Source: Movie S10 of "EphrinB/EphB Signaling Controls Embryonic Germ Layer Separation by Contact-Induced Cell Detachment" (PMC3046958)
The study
The authors put pieces of Xenopus gastrula tissue together in a dish, a mesoderm explant against a dissected ectodermal blastocoel roof (BCR), film the reconstituted boundary live, and test what ephrinB/EphB signalling and the small GTPases RhoA and Rac do there.

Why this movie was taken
It is part of the work on where active GTPases are found in mesoderm cells. Green: mesoderm explant expressing GFP-Wasp-GBD, the GTPase-binding domain of N-Wasp fused to GFP; at low expression it is expected to accumulate where active Cdc42/Rac is concentrated. Red: BCR cells expressing mCherry, which outlines their membranes. No knockdown or inhibitor is mentioned for this movie. Spinning disc confocal, 40x oil objective, one merged two-colour panel, 1 min between frames. No scale bar or printed clock is known. The file opens with a text card, which is not data.

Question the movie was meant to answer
Where is the GFP-Wasp-GBD signal in mesoderm cells next to the BCR, does it change over time, and is any change related to how the cells behave at the boundary?

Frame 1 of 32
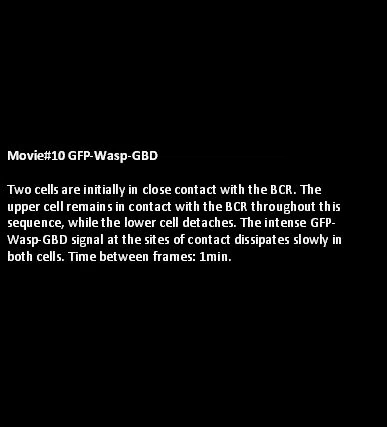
The system is a rebuilt tissue boundary from the frog gastrula, where mesoderm cells crawl along the inner face of the ectodermal blastocoel roof (BCR) without mixing into it. In other work on this boundary, ephrins and Eph receptors meet across the interface and signal into both tissues, and cells there alternate between attaching and detaching. Cadherin adhesion favours contact, while Eph-driven actomyosin contraction favours detachment, with transient activation of Rho GTPases in between (PMC4172438). Here the mesoderm carries GFP-Wasp-GBD, which binds Cdc42 and Rac in their GTP-loaded form, so local enrichment at the cortex would suggest active GTPase, where Wasp-family proteins could promote branched actin. Membrane ruffling or overlap could also brighten a contact, so enrichment alone is not proof. The mCherry-labelled BCR cells show which mesoderm surface faces ectoderm.

No cells are visible yet, so the state of the tissue cannot be judged from this frame, which is only the authors' card. It states that two mesoderm cells start in close contact, the upper one stays attached and the lower one detaches, and the contact signal fades slowly in both. If so, loss of the probe would not by itself predict separation, a claim the coming frames must test.

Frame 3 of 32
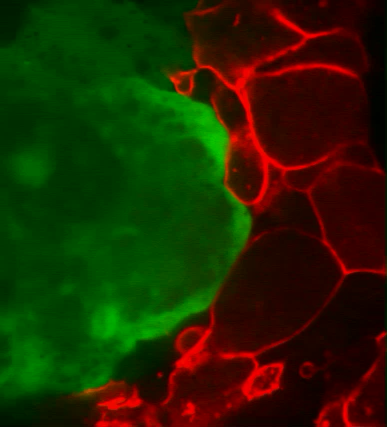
The mesoderm is already pressed closely against the BCR, and GFP-Wasp-GBD is concentrated toward that face, consistent with active Cdc42/Rac at the contacts. The signal is strongest in a broad zone against a narrow BCR cell profile. A second patch fills a mesodermal bulge pushing into the cleft beside the next, larger BCR cell, and much of the flank along that cell is dimmer. GTPase activity is therefore probably patchy along the interface, perhaps strongest where mesoderm protrudes.

The enrichment is not strictly confined to contact: it continues along edges facing small gaps above and below. These bands are also thicker than a simple membrane line, so yolk-poor cytoplasm, which would hold more of any soluble GFP, could add to them. On the ectodermal side, small mCherry-outlined loops reach into the gaps, probably BCR protrusions or blebs. The line between the two mesoderm cells is hard to place, and with no earlier tissue frame, this is a baseline.

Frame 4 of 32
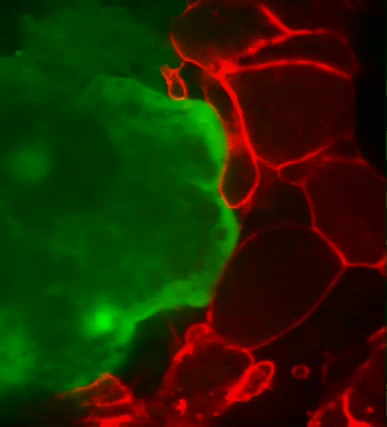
The mesoderm stays attached along its main BCR contacts, but its surface is remodelling within a minute. The narrow BCR cell's rounded end now dents the mesoderm more deeply, and the whole interface has shifted into the mesoderm while a bright spot deep in the explant barely moved. The mesodermal front has therefore shortened, either by pulling back or because the BCR pressed in; this pair of frames cannot separate the two.

From the dent, a GFP-Wasp-GBD streak runs inward, probably marking the border between the two mesoderm cells or a cortical fold. Below, the mesodermal edge withdraws from its gap, widening it, and a fine mCherry thread crosses the space, possibly a BCR filopodium or retraction fibre. Above, the small BCR loop has lengthened to touch the mesoderm.

The probe remains strong at the narrow BCR cell and on the receding lower edge, so enrichment accompanies both contact and local withdrawal, with no clear fading yet.

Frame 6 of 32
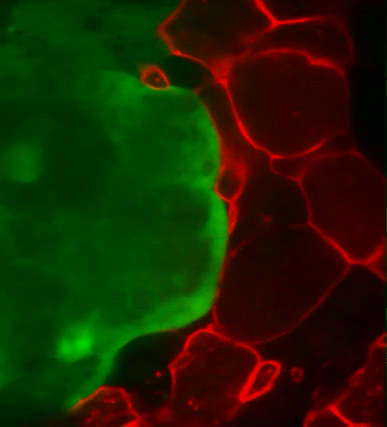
The two mesoderm cells are now diverging in probe distribution while both stay attached. The upper cell loses the thick GFP-Wasp-GBD zone against the narrow BCR cell, mostly within the first minute, keeping a thinner, patchy rim although the membranes remain apposed. Active Cdc42/Rac may be falling there without separation. However, round dark inclusions, probably yolk platelets, appear where the bright zone was, so yolk-poor cytoplasm may also have retreated; the changing profile of the narrow BCR cell allows some focal shift too.

The lower cell does the opposite: its flank along the larger BCR cell, dim before, fills in with GFP-Wasp-GBD until the whole front carries a continuous bright rim. Its bulge flattens along that BCR cell and its lower corner spreads outward, narrowing the cleft, so the earlier withdrawal there was temporary and the probe rises as contact spreads. The inward streak persists, strengthening its reading as the border between the cells.

Above, the gap widens and the small BCR loop stays on the mesoderm, losing its visible link to the BCR: possibly a stretched protrusion, still joined out of plane.

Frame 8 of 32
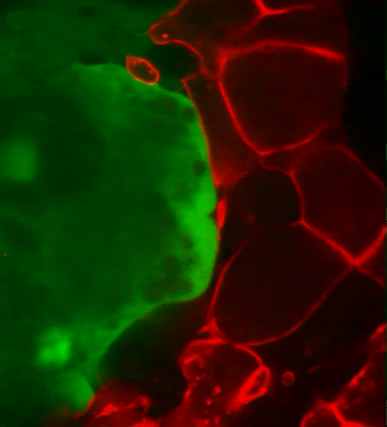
The lower mesoderm cell is starting to detach from the larger BCR cell, with separation beginning at its lower corner. The corner withdraws within the first minute while the flank above still touches; the cleft then opens further up that flank, leaving contact mainly with a short BCR profile near the mesodermal cell border. The earlier spreading there was temporary. Local contraction and weaker adhesion could drive this peeling, but neither is measured, and faint mCherry in the cleft leaves contact out of plane possible.

GFP-Wasp-GBD thins along the receding lower edge, where yolk-like inclusions come into view, yet on the flank it brightens and deepens to its strongest level so far, widest near the border. This first detachment therefore begins while the probe is rising, not after it is lost.

The upper cell bulges beside the retreating or out-of-plane tip of the narrow BCR cell, and GFP-Wasp-GBD brightens in this bulge. Its earlier dimming was thus not a steady decline; renewed Cdc42/Rac activity may accompany protrusion, although yolk-poor cytoplasm could also fill the bulge.

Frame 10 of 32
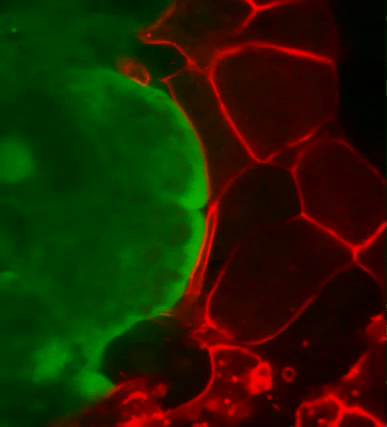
The BCR is re-covering the flank of the lower mesoderm cell with a thin process. The short mCherry profile at the mesodermal cell border becomes two closely spaced membranes running down that flank. Most of this lengthening occurs in the first minute, and a diffuse veil then reaches the lower corner. The profile was separate from the narrow BCR cell's tip before it lengthened, so it probably belongs to another BCR cell, either extending a process or moving its edge into focus. The lower cell has thus parted from the larger BCR cell's body, but not from ectoderm altogether.

Under this new contact, the lower cell's GFP-Wasp-GBD zone loses depth and becomes a thin rim, although the signal right at the membrane stays bright. The upper cell stays apposed and rounds outward; its probe band thickens and brightens in the first minute, then narrows back to about its earlier level, remaining brightest beside the border. Renewed contact therefore does not restore the lower cell's broad zone. Because depth is lost more than edge brightness, inward redistribution of yolk-poor cytoplasm explains this at least as well as falling Cdc42/Rac activity.

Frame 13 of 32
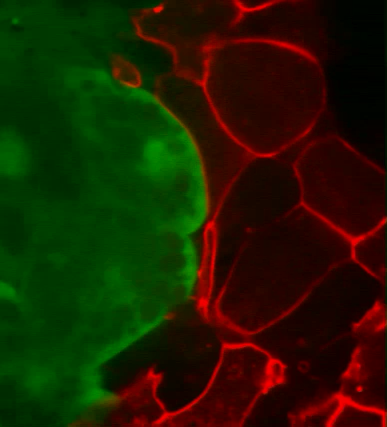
The lower mesoderm cell now parts from the BCR process that had covered its flank, while the upper cell stays apposed to the narrow BCR cell. Contact holds for the first two minutes; in the last, a cleft opens from the mesodermal cell border down the flank. Short mCherry threads and specks persist at its lower corner, probably retraction fibres or BCR membrane left on the mesoderm.

GFP-Wasp-GBD had already become thin and broken along the lower cell's flank before this cleft appeared, with yolk-like inclusions reaching the edge. The attached upper cell's rim also thins, so falling Cdc42/Rac activity, if that is what dimming reports, does not dictate detachment; contraction or adhesion may decide. A bright patch appears inside the upper cell, perhaps yolk-poor cytoplasm or its nucleus entering focus, rather than cortical GTPase.

The covering process now shows a closed upper end beside the narrow BCR cell, supporting a separate BCR cell as its source.

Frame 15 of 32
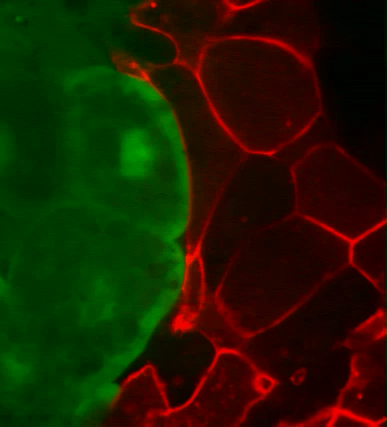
The ectoderm regains contact with the lower mesoderm cell, so the separation in my last note was temporary. At first the cleft stays open, crossed by short mCherry spikes, while the BCR process pushes a ruffle from its lower end toward the mesoderm. In the second minute the process broadens and meets the cell's upper flank again, leaving the lower flank free. Protrusion may drive this reattachment, though the mesoderm also changes shape and its lower edge fills out toward another BCR cell.

GFP-Wasp-GBD brightens on the lower cell's upper flank before contact returns, then becomes thin and patchy there as a broader band forms along the free lower edge. Cdc42/Rac activity may therefore track protrusion or reshaping more than contact. Yolk-poor cytoplasm remains an alternative.

The upper cell stays attached with a continuous rim, but its front flattens and recedes as the narrow BCR cell widens. Its internal patch sharpens, favouring a nucleus. The clearer mesodermal border suggests some focal shift.

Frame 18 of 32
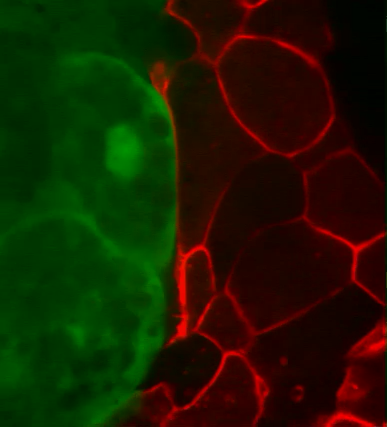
The lower mesoderm cell is detaching again, now along its whole exposed flank, while its upper neighbour stays on the narrow BCR cell. A cleft crossed by mCherry spikes opens within a minute; the lower cell then rounds out and briefly nears the process mid-flank, as a gap forms by the mesodermal border. By the last minute the gaps have joined, leaving mainly a mCherry tether at the process's lower end. The tether probably marks residual adhesion, and the process's thick, spiky facing membrane probably reflects folding or ruffling as tension is released.

GFP-Wasp-GBD fades first on the lower cell's upper flank; its lower band then breaks up as yolk-like inclusions approach the edge. The attached upper cell's rim also thins, staying brightest at its shoulder. Falling Cdc42/Rac activity therefore still does not distinguish staying from leaving, though yolk redistribution or focus could contribute.

The upper cell's front and its likely nucleus recede together as the narrow BCR cell widens, suggesting that the cell body moves back with its contact intact.

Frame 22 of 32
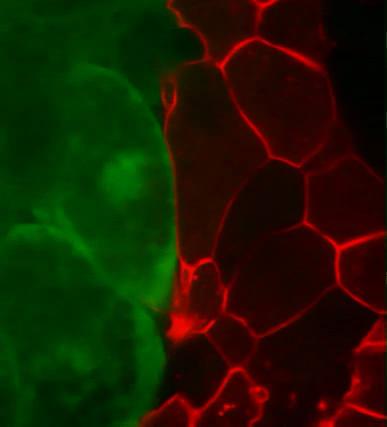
The upper mesoderm cell extends its lower corner along the BCR into space beside the detached lower cell. Its corner, likely nucleus and border with the lower cell shift the same way while the neighbouring ectoderm hardly moves, suggesting migration or spreading rather than simple tissue drift. The corner first touches the BCR process, is separated from it by a narrow gap for about two minutes, then comes close again. GFP-Wasp-GBD dims at the opposite shoulder, where contact with the small BCR loop opens, and strengthens in the advancing corner. Cdc42/Rac activity may therefore be redistributed toward protrusion, although yolk-poor cytoplasm could also fill the corner.

The BCR process first throws a broad mCherry veil back onto the lower cell. Within another minute the veil pulls away into a small loop and a bright, spiky base, probably folded or ruffled membrane, while the process behind it stands as a closed, cell-like profile. A fine thread finally enters the cleft between the mesoderm cells.

The lower cell remains largely detached, yet the probe band along its free edge becomes smooth and broad again as yolk-like inclusions leave the edge. The band gains little brightness, so redistribution of yolk-poor cytoplasm may explain its return, but a broad band clearly does not need ectodermal contact.

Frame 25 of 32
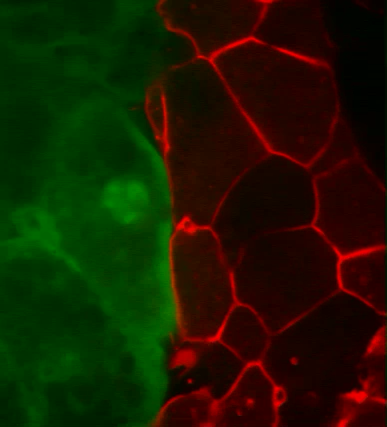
The upper mesoderm cell keeps its attachment by changing partners. Its shoulder peels further from the narrow BCR cell, whose edge there forms a longer loop with a fine thread toward the mesoderm. Meanwhile its likely nucleus and lower corner continue toward the lower cell, and the corner gains a long contact with the next BCR cell, mostly in the first two minutes. This is the same closed BCR profile that earlier covered the lower cell's flank, so the ectodermal cell that one mesoderm cell left has been taken up by its neighbour. It changes from a small, ruffled profile into a broad cell with a smooth front, although part of the widening may be focal. Its bright base ends as a separate-looking blob, perhaps shed membrane or a process leaving focus.

GFP-Wasp-GBD peaks in the advancing corner, then spreads into a narrower band along the new contact, consistent with Cdc42/Rac activity accompanying contact formation. The lower cell stays largely free, and its band becomes duller and mottled. The sharper, lobed nuclear signal suggests a soluble probe pool, so cytoplasmic thickness still matters.

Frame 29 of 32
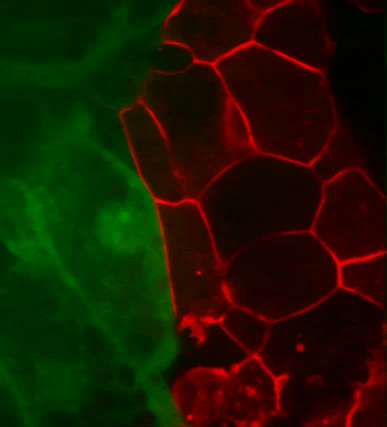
The upper mesoderm cell keeps its newer BCR contact while losing its old partner. At its opposite shoulder, the small BCR loop grows into a long, blade-like profile that comes to lie between the mesoderm and the old BCR cell; it is probably another cell or a broad process entering this plane. The mesoderm touches only the blade's lower part, and the flank above stands free. At the lower corner, contact first peels back from the newer BCR cell's end, opening a cleft for about two minutes, and then the corner bulges past that end, so the attachment is repeatedly tested rather than fixed.

GFP-Wasp-GBD in the corner stays bright while the cleft is open, including on the freed surface, then falls by about a third as the corner pushes forward again, leaving a weak, patchy rim although contact persists. The drop is much larger than the change in the explant as a whole, but yolk-like inclusions reach this edge and the likely nucleus dims too, so focus may add to any fall in active Cdc42/Rac. Here the probe does not simply follow protrusion. The lower cell's main free edge also remains dull.

The spiky mCherry blob rejoins the BCR cell's end, favouring a ruffle over the shed membrane I suggested.

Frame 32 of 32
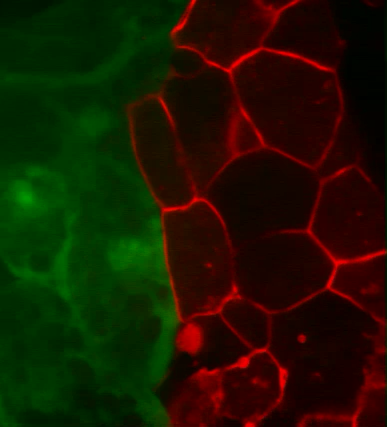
The upper mesoderm cell pushes its lower corner further past the end of its newer BCR partner, holding that contact while its front rounds into the open cleft. The notch beside the lower cell moves the same way, with a fine mCherry thread at its tip, probably a residual tether. GFP-Wasp-GBD first fades further in the corner, then re-forms as a broad but modest band along the free front, while the rim along the contact stays thin and uneven. Active Cdc42/Rac may therefore accompany this protrusion, but the advance began while the probe was low and yolk-like inclusions sit just behind the band, so yolk-poor cytoplasm filling the bulge could explain it as well.

The BCR ruffle rounds into a filled mCherry knob, and the cell end closes smoothly beside it. The knob could be a bleb or pinched fragment, reopening the shed-membrane possibility.

A second nucleus-like signal sharpens deeper in the mesoderm, so focus or cell position has changed there. Across the movie, probe at the BCR-facing edge falls by about half while the explant as a whole falls by about a third, so bleaching or depth accounts for much of the slow fading; local rises and falls remain, and they do not predict which cell detaches.

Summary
At this boundary, mesoderm cells hold and release the ectoderm while both tissues remodel their surfaces. In other work, cadherin adhesion favours contact and Eph-driven contraction favours separation (PMC4172438); neither is measured here. Times count from the first tissue frame viewed (frame 3).

At 0 min, two mesoderm cells press against the BCR with thick GFP-Wasp-GBD zones, consistent with active Cdc42/Rac. By 3 min, the upper cell's zone has thinned while contact holds, and the lower cell's has built up along its whole front. The lower cell starts peeling at its corner by 5 min, with its probe zone at its strongest. A BCR process covers its flank by 7 min, loses it at 10, touches again at 12 and parts once more by 15. The lower cell then stays mostly free; its edge band is smooth and broad again at 18-19 min, though little brighter.

The upper cell remains attached but shifts along the BCR. By 22 min it has joined the very BCR cell that had covered its neighbour, and a new BCR profile then comes between it and its old partner. From 15 to 29 min its nucleus travels most of one BCR cell length relative to the ectoderm. Contact is thus dynamic, and staying attached involves changing neighbours.

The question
The movie answers partly. GFP-Wasp-GBD is strongest at the BCR-facing edge early on, including edges along gaps (frames 3-10). It then declines in both cells: the upper rim falls while attached, and the lower cell's flank dims before its later separations (frames 10-13, 15-18) but was rising at its first (frames 6-8). Probe level therefore does not decide which cell detaches, agreeing with the card. Part of the slow decline is shared: edge signal falls by about half from frame 3 to 32, but the whole mesoderm also falls by about a third, pointing to bleaching or focus. Relative to nearby cytoplasm, the upper edge goes from about 1.5-fold to 1.1-1.2-fold, so some loss is local. Changes on top are not steady. The probe rises in bulges and in the corner that makes the new contact (frames 7-8, 22-23), yet it drops by a third while the corner advances again (frames 27-29), so a link to protrusion is only partial. The bright bands are largely inclusion-free zones whose thickness changes as yolk-like granules come and go. The bright lobes in the authors' companion RhoA-probe movie also look inclusion-free. Without a volume marker, and with two cells followed, GTPase activity and cause remain unproven.

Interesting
First, the upper cell exchanges BCR partners without fully letting go (frames 22-32), taking over the ectodermal cell its neighbour left. Mesoderm might migrate along ectoderm by making new contacts ahead while peeling old ones. I am confident of the exchange and fairly confident the cell body moves, because nucleus, corner and cell border travel together; whether it crawls or is pulled is open. Z-stacks with a mesoderm membrane marker and labelled cadherin would test it.

Second, BCR cells extend ruffles, covering processes and threads into the clefts (frames 9-22), and one ruffle ends as a rounded knob (frame 32). Ectoderm may actively probe or recapture mesoderm, and tethers may resist separation. The processes are clear, their function is a guess. Mosaic labelling, an actin reporter in BCR and ectoderm-only Rac inhibition could test it.

Third, probe streaks line presumed mesoderm-mesoderm borders from about frame 16 onward. Active GTPase may not be specific to ectodermal contact, or yolk-poor cytoplasm and overlapping edges may collect there. Confidence is low; compare a GTPase-binding-dead GFP probe, ratioed against a cytoplasmic marker.

